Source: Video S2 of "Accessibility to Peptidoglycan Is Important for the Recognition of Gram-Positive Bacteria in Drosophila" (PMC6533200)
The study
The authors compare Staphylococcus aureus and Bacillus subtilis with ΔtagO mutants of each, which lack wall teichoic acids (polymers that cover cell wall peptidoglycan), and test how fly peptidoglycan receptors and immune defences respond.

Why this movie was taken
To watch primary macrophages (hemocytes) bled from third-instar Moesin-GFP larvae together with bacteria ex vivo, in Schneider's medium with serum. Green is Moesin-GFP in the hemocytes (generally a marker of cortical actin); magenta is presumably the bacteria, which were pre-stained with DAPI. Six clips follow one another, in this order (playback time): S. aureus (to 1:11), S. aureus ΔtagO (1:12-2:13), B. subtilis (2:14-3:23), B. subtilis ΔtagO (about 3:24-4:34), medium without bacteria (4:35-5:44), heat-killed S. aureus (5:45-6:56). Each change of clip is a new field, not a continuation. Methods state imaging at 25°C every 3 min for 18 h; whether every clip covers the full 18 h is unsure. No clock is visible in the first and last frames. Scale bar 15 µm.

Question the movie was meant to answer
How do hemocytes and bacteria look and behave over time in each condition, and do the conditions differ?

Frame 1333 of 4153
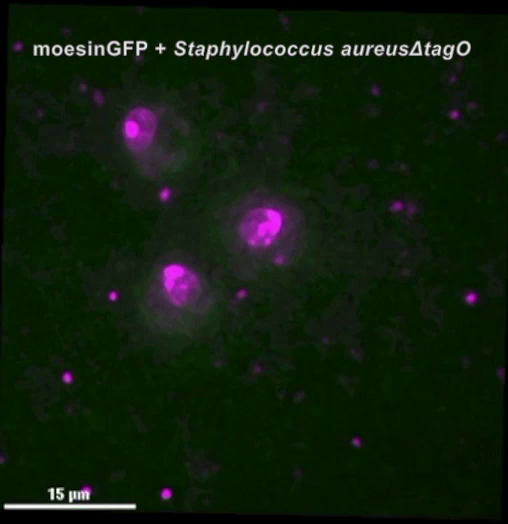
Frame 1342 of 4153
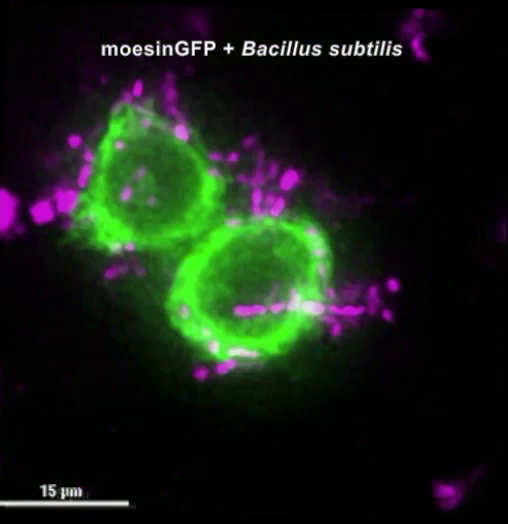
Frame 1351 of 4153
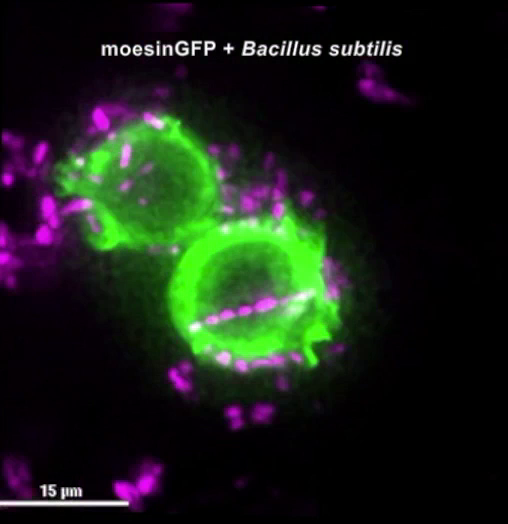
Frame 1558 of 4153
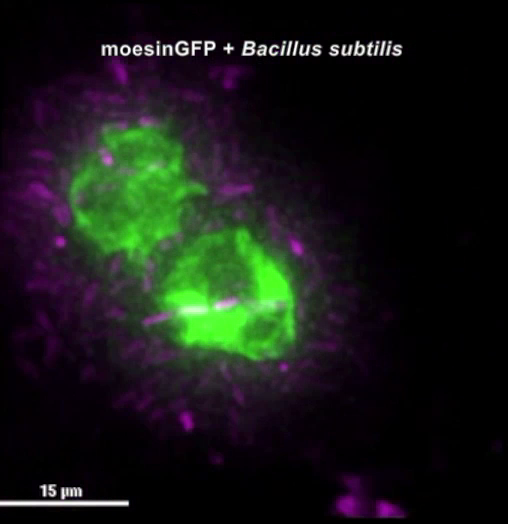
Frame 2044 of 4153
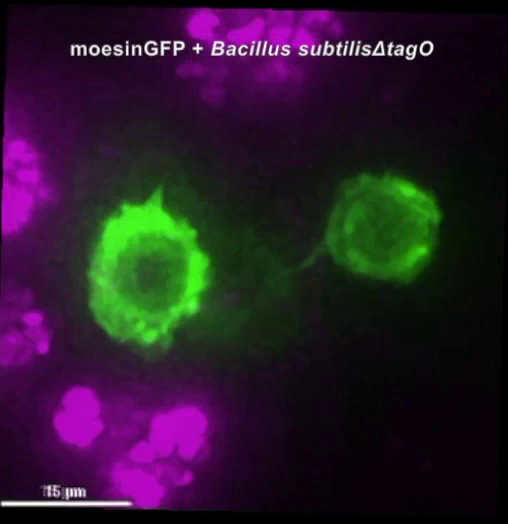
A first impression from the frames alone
Both hemocytes freeze without losing cortex or nuclear exclusion. Seen: after fast remodelling early in the clip, both outlines, the upper cell's right-hand spike and the lower cell's angular Moesin mass stay almost superimposable from 1542 to 2016. Moesin only dims and no nucleus takes up DAPI. Inference: my summary blamed the length of the prey, but the upper cell has no long chain and stops too. A shared cause such as oxygen or ATP depletion, a secreted bacterial product, or acidification fits better. With S. aureus ΔtagO, arrest also came before cortical fading, so a rigor-like stop may be an early step that B. subtilis cells never pass. In bacteria-free and B. subtilis ΔtagO clips the cells kept moving.

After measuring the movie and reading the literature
Fly immune cells freeze early with B. subtilis
In one field, both of two fly immune cells mixed with ordinary Bacillus subtilis changed shape for roughly half an hour, then stopped at almost the same moment and held a near-fixed shape for the rest of the recording, about half a day before the time at which the paper says signs of death appear.

The evidence is one field with two touching cells, and the tests that would identify a cause (viability dye, oxygen or ATP reading, conditioned medium, washout, more fields) cannot be run on this movie.

A fly macrophage normally keeps ruffling and crawling. With wild-type B. subtilis, 2 of 2 hemocytes do this only briefly. Their Moesin-rich rims remodel strongly until about frame 1359 and settle by 1373, in both cells at the sampling available. After slow creep they hold shape to the end: frame 2017 correlates with 1541 at 0.90 (upper) and 0.95 (lower). The observation is confirmed, but the stop comes well before 1423-1542.

It is not a repeated picture: no consecutive frames are identical and objects outside keep rearranging. Measured cell by cell, 7 of 8 control cells (B. subtilis ΔtagO, medium, heat-killed S. aureus) change far more. One of 4 heat-killed cells, however, becomes as still from frame to frame, though it goes on rounding and dimming over longer spans. Stillness alone therefore does not require live bacteria. Moesin dims smoothly and no nucleus-sized DAPI signal appears, unlike both live S. aureus clips; free dye may simply be scarce.

Arrest before fading also occurs in 2 of 2 S. aureus cells, together at frames 50-57, one of which later changes shape again, and in 3 of 3 S. aureus ΔtagO cells, at different times. A dish-wide trigger fits the first and not the second.

The reader's argument against chain length is reasonable but not decisive, since the upper cell also carries a shorter row of rods. A shared cause linked to live bacteria is the best explanation at about 50%. Oxygen loss, a secreted product and acidification cannot be told apart, and early unstained death remains a strong rival.

The paper gives hallmarks of death at about 1:15 h, 4:30 h and 12:30 h for S. aureus, S. aureus ΔtagO and B. subtilis. On its stated 3-min, 18-h schedule, which the playback length supports but no clock proves, the first coincides with the motility stop and the second roughly with the last cell's stop, but the B. subtilis cells stop at about 0.5-0.9 h. I found no mention or plot of this in the passages, figures and supplements examined.

The nearest result is rapid hemocyte freezing by Photorhabdus and its Mcf1 toxin in fly embryos (PMC2707623). What is new is a similar early, lasting stop in two larval cells with a Bacillus usually thought harmless.

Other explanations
1. Early death of both cells, a corpse that never stains (25%). For: no recovery to the end of the clip, steady GFP loss, and arrest in S. aureus coincides with the paper's death time. Against: no lysis, no nuclear stain, cortex retained. Paralysis and death cannot be separated here.

2. Oxygen or ATP depletion specifically (about 15%, inside the shared-cause 50%). For: synchronous rigor-like stop with overnight-culture bacteria. Against: starts within about 1 h; an oxygen-electrode membrane covered the well (permeability is outside knowledge); external magenta objects keep rearranging and dim rods accumulate for hours, though drift could do this. Not excluded, no direct support.

3. Each cell stopped by its own prey (12%). For: the lower cell is spanned by a straight chain about 153 px long; the upper cell is not chain-free, a shorter row of rods lies across it. Against: the two loads differ yet the stops nearly coincide.

4. Phototoxicity or spontaneous quieting ex vivo (10%). For: 1 of 4 heat-killed cells quietens. Against: 7 of 8 control cells under the same stated protocol stay active; exposure per clip is not stated.

5. Focus drop, time gap or stabilisation artefact (3%). For: both cells change look abruptly from 1352 to 1359, perhaps with a plane shift. Against: cannot explain about 650 near-static frames while other objects move.

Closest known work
PMC2707623 (PLoS Pathog 2009; opened in passages). Same: fly hemocytes, moesin-labelled, stop within about 20 min of meeting live Photorhabdus or its toxin Mcf1; protrusions retained but static; bacteria still bind; judged independent or upstream of apoptosis. Different: in vivo embryo, insect pathogen, movies of about an hour, and non-pathogenic E. coli did not freeze cells. Left as new: an early, lasting stop in 2 larval hemocytes ex vivo with wild-type B. subtilis.

PMC6533200 (source, opened): same data, reports late death, not arrest.

PMC8540962 (search only): B. subtilis makes macrophages release extracellular traps; a different response.

PMC2649448 (search only): anthrax lethal toxin immobilises the actin network in lung epithelium.

PMC10716152 (search only): Mcf1 structure and mechanism.

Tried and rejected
Outline IoU as main measure dropped: quiet medium cells also score 0.97. Spike-tip tracker failed. Chain-length thresholding fragments after 1541, so no claim about chain growth. Fixed 'nuclear' boxes overlapped rods and Moesin; a nucleus-sized blob measure was used instead. My earlier statement that heat-killed bacteria do not stop cells was too broad: the added per-cell test found 1 of 4 nearly still. mmc2 opened: its S. aureus and S. aureus ΔtagO cells stain late, but it has no B. subtilis and uses 15-min steps. Searches on motility loss before death and on hypoxia gave nothing closer.

